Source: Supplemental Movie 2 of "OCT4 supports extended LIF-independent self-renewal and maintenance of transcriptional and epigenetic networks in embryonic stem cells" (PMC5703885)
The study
The authors use ZHTc6 (iOCT4) mouse ES cells, which carry one wild-type OCT4 allele and a Tet-off OCT4 transgene (on without doxycycline, repressed with it). They ask how OCT4 expression affects self-renewal without the cytokine LIF, and test the cells' gene expression, chromatin and ability to differentiate.

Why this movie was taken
It is part of the differentiation tests. iOCT4 cells from lines derived without LIF were cultured for two weeks in serum-free medium without LIF and with doxycycline, to lower OCT4. A companion movie shows wild-type R1 ES cells differentiated in serum-free medium without LIF. This is a single transmitted-light view, apparently phase contrast, with black bars above and below; no fluorescent marker is described, and the blue and yellow tints are not stated to report anything. There are 73 frames; frame interval, total duration and scale are not given, and no clock or scale bar is visible in the frames supplied.

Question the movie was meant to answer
What do iOCT4 cells look like, and how do they behave, after two weeks in these conditions?

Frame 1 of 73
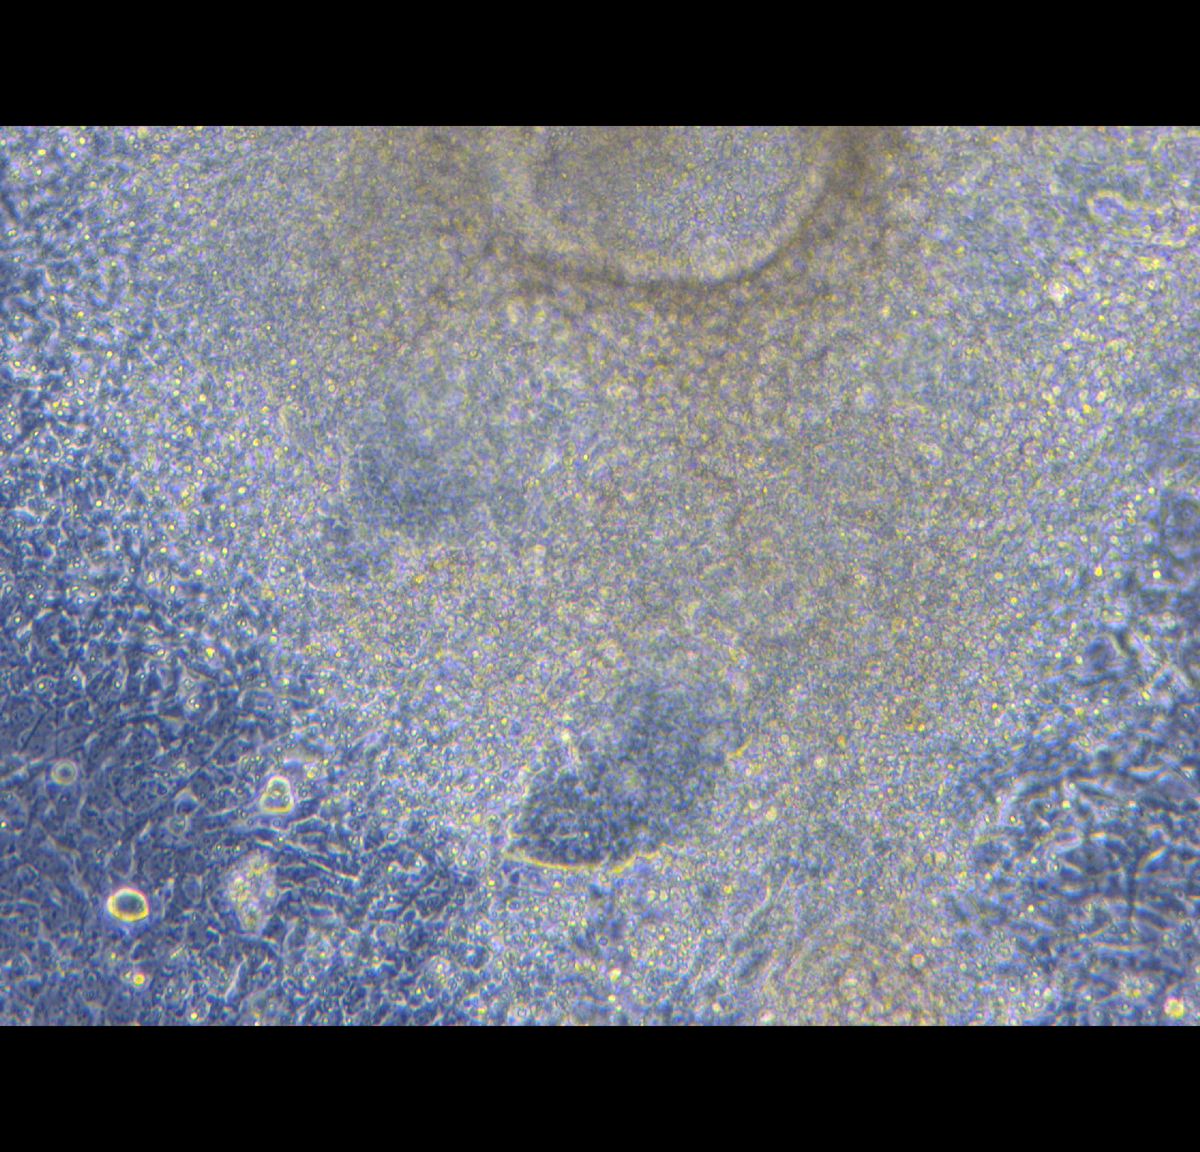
Mouse ES cells stay pluripotent when OCT4, working with partners such as SOX2 and NANOG, keeps self-renewal genes on and lineage genes off, with LIF normally supporting this network through STAT3. OCT4 dose matters: in earlier work, removing OCT4 pushed ES cells toward trophectoderm, excess drove some toward endoderm and mesoderm, and one-allele cells, including ZHTc6 kept in doxycycline, differentiated more slowly than wild type after LIF withdrawal (PMC3650585). Here doxycycline silences the transgene, but the wild-type allele can still supply OCT4, so the cells are lowered rather than emptied of it. The experiment asks whether cells derived without LIF can still leave the pluripotent state and form working tissue.

After two weeks the culture is no longer a set of compact, smooth-edged ES colonies. The cells have built a continuous, uneven tissue: flat, angular and elongated cells spread at the margins, a thick, densely packed multilayer fills the centre, and one rounded structure with a pale rim is probably a cyst or dome. Within the multilayer, a sharply edged patch is either a thinner area or a separate cell sheet. A few rounded, refractile cells are dividing, detaching or dying. This variety suggests differentiation, but shape alone cannot name lineages or report OCT4. Movement may say more: rhythmic twitching, for example, would point to cardiomyocytes.

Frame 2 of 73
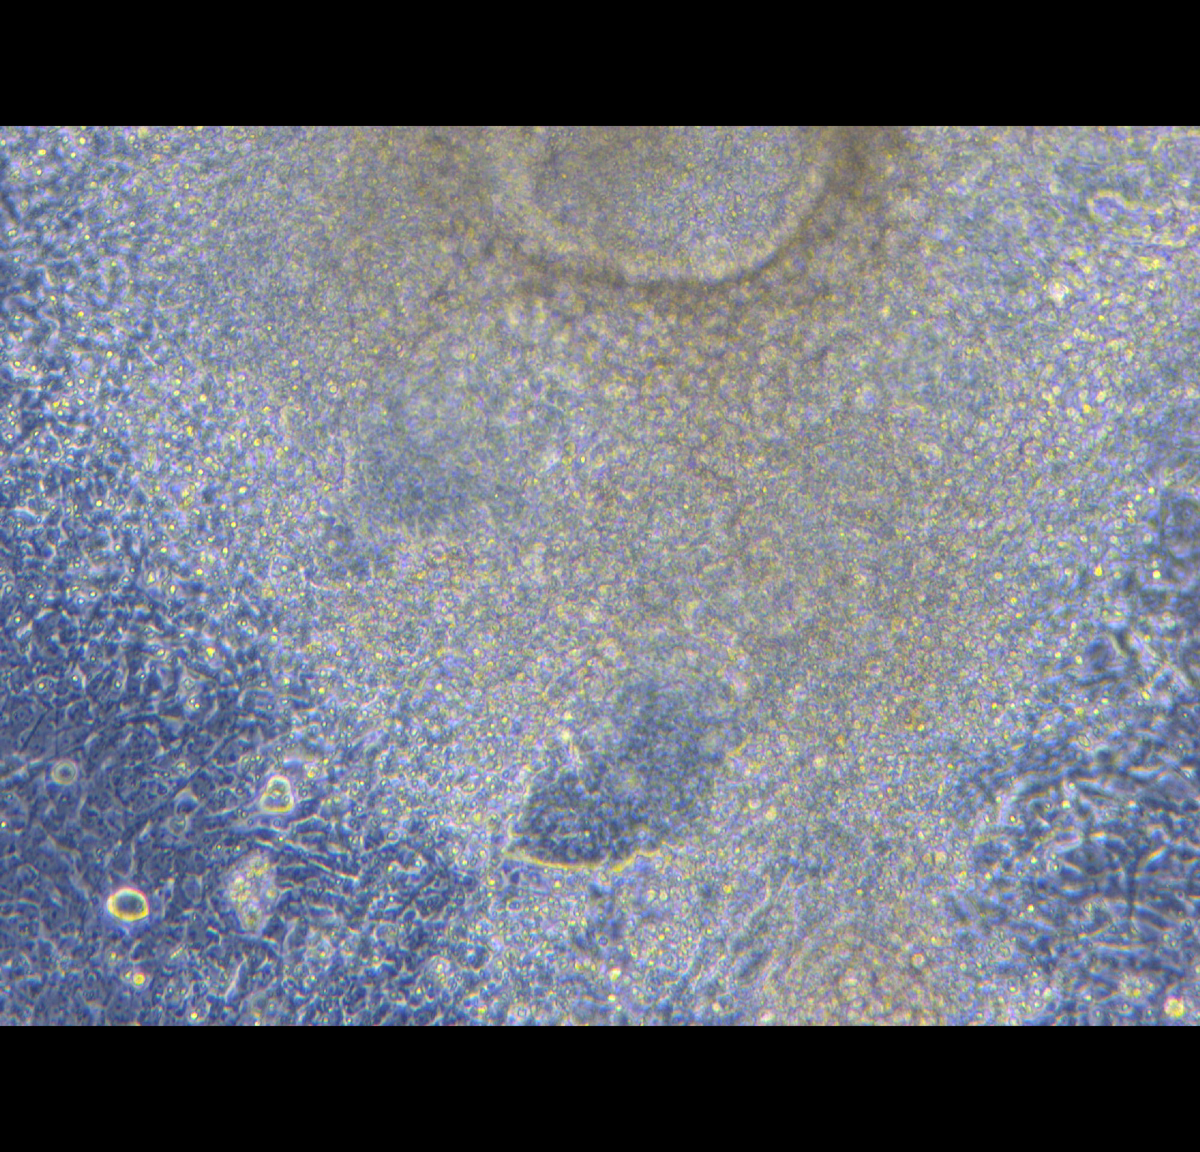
Part of the thick multilayer has probably deformed, and an active contraction is one candidate cause. Between the rounded structure and the sharp-edged patch, small cells and the darker area shift slightly and unequally, and their texture changes. The flat cells and the rounded, refractile ones at the margin stay in place. A moving stage would have carried everything together, so the tissue itself seems to be straining locally, with the cells there probably being pulled through their attachments to neighbours.

If this is muscle, calcium released in electrically coupled cardiomyocytes would be driving actin and myosin to shorten, and cells that cannot contract would be dragged along. One small displacement cannot establish that: slow tissue movement or a slight change in height within the layer could look similar. The test is whether the same region recoils and then repeats the movement. No cell visibly divides, dies or migrates over this interval.

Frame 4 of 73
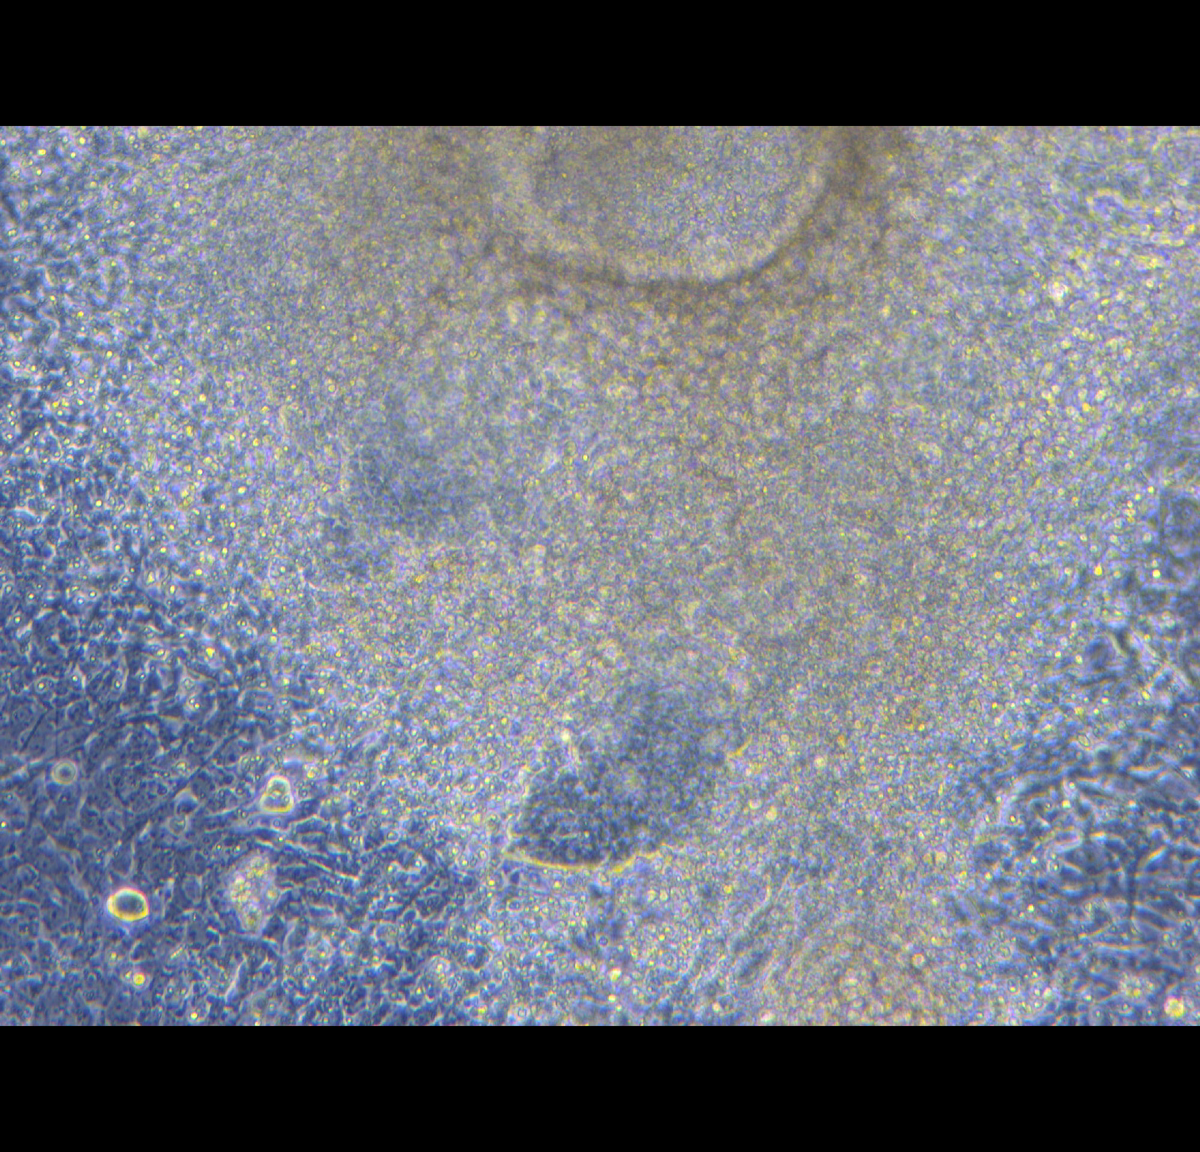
The multilayer has sprung back, which makes a brief active contraction more likely. By frame 3 the small cells around the darker area have returned almost to their frame 1 places and the darker area regains its tone; by frame 4 they barely move. The cells between the darker area and the sharp-edged patch slip back toward the patch and the flat-cell margin, which is recoil and not further strain. If this is muscle, calcium has been cleared, actin and myosin have let go, and the stretched matrix and neighbours have restored the shape.

A second area now begins to move. On the opposite flank of the rounded structure, the multilayer shifts inward from the outer margin at frame 4, while the first area rests. A force that acts here when the other side is quiet cannot be a simple drag from the first area, so the culture probably holds more than one group of contractile cells. One cycle in the first area and the start of one in the second do not show rhythm, and lineage remains open.

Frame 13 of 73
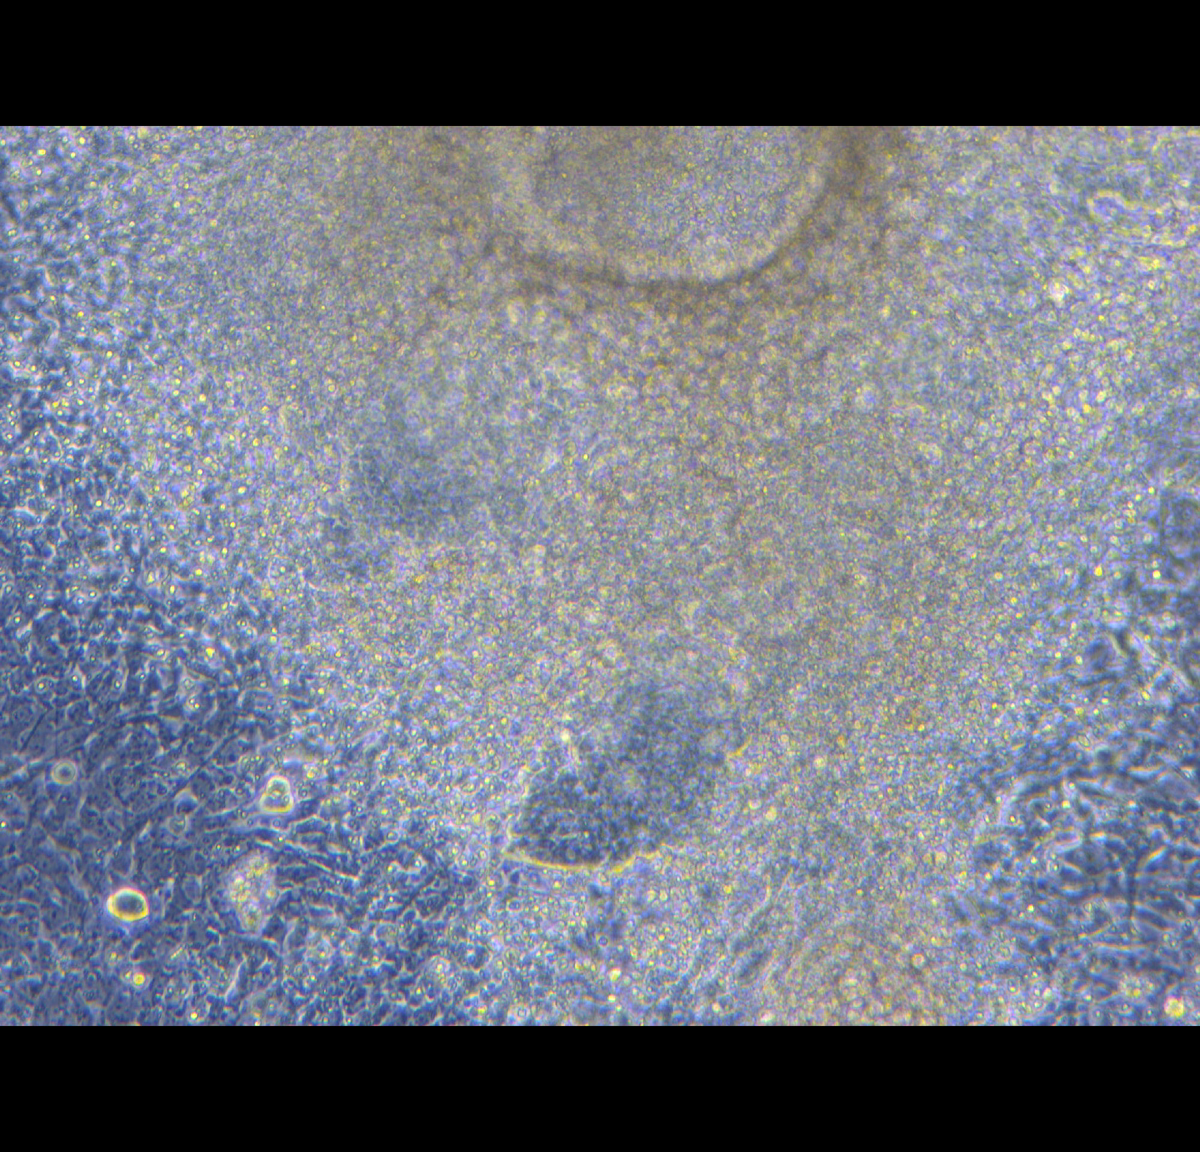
The tissue contracts in three places over this interval, and in one of them the order is visible. The second area, on the opposite flank of the rounded structure, reaches its full pull at frame 5 and is almost back by frame 6. After a rest, the sharp-edged patch contracts by itself at frame 9: its lower and outer edges draw inward while the darker area is still. One frame later the patch has let go and the cells around the darker area converge on it, and by frame 11 they too have recoiled and rest to frame 13.

The patch is therefore not just a passive flap dragged by the darker area, since it moves first and its own cells close together. If these are cardiomyocytes, an electrical wave probably passed from the patch through gap junctions to the darker area, each releasing calcium in turn. The second pull of the darker area comes eight frames after its first. That is a recurring, local and elastic movement, which tissue creep explains poorly, though the cell type is still inferred.

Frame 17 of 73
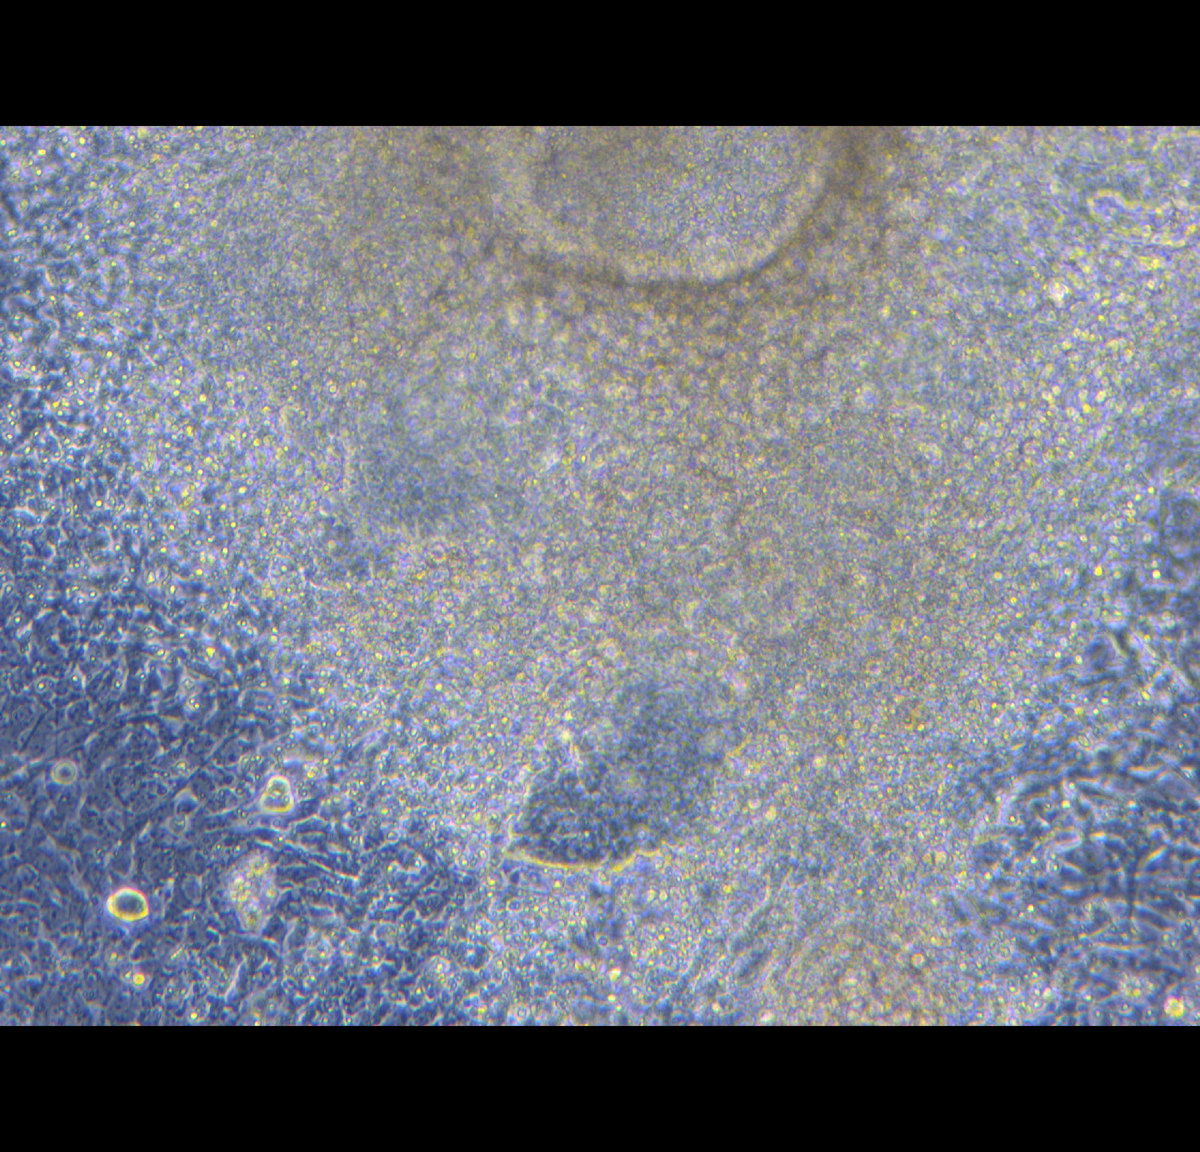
The same part of the multilayer contracts for a third time, after a rest, which makes a recurring active contraction the best explanation. The cells hold still through frame 16, then at frame 17 those on both sides of the darker area converge on it and on the paler zone beside it, and the dark zone pales slightly as its fine lines fade. The sharp-edged patch closes inward in the same frame, its edges shifting less than the cells around the darker area. The flat marginal cells stay put and sharp, so neither the stage nor the focus moved; the near flank of the rounded structure is tugged slightly toward the pull.

This onset is seven frames after the last, against eight before, so the timing is beginning to look rhythmic. In cardiomyocytes, pacemaker-like cells would slowly depolarise during rest, then trigger calcium release that re-engages actin and myosin across coupled neighbours. The patch and darker area now move within one frame, so the delay between them is probably about one frame step or less. Three beats are few, and other muscle remains possible.

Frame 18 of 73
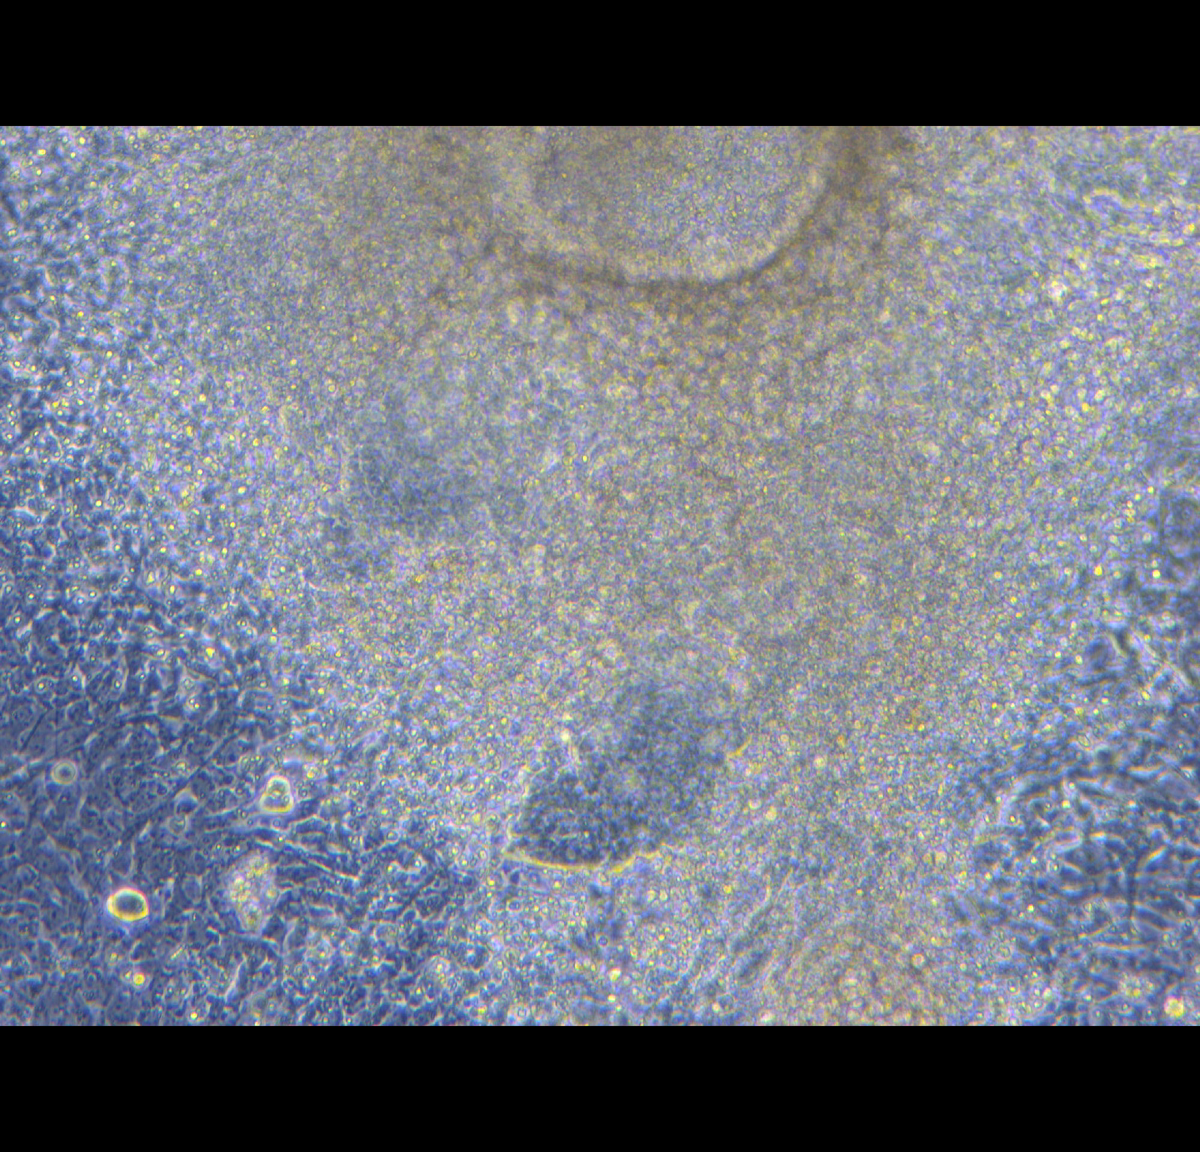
The first contracting area lets go just as the second one pulls. Around the darker area the cells slip outward almost all the way to rest, fine linear detail returns and the dark zone deepens. The sharp-edged patch reopens too. Meanwhile the multilayer on the opposite flank of the rounded structure shifts from the outer margin toward that structure, about as far as the first area's cells moved. Flat marginal cells stay sharp and still.

The release within one frame step is the recoil expected if calcium is pumped back into stores and actin and myosin disengage, with stretched neighbours and matrix restoring the shape.

The second area's pull comes 13 frames after its first full pull, while the darker area has pulled twice in that time, at frames 10 and 17. Two groups with different pacing are therefore active: either the second has its own slower pacemaker, or it answers only some of the impulses from the first. The pulls in the two areas are only one frame apart here, so conduction between them is still possible. Cardiac identity is not shown yet.

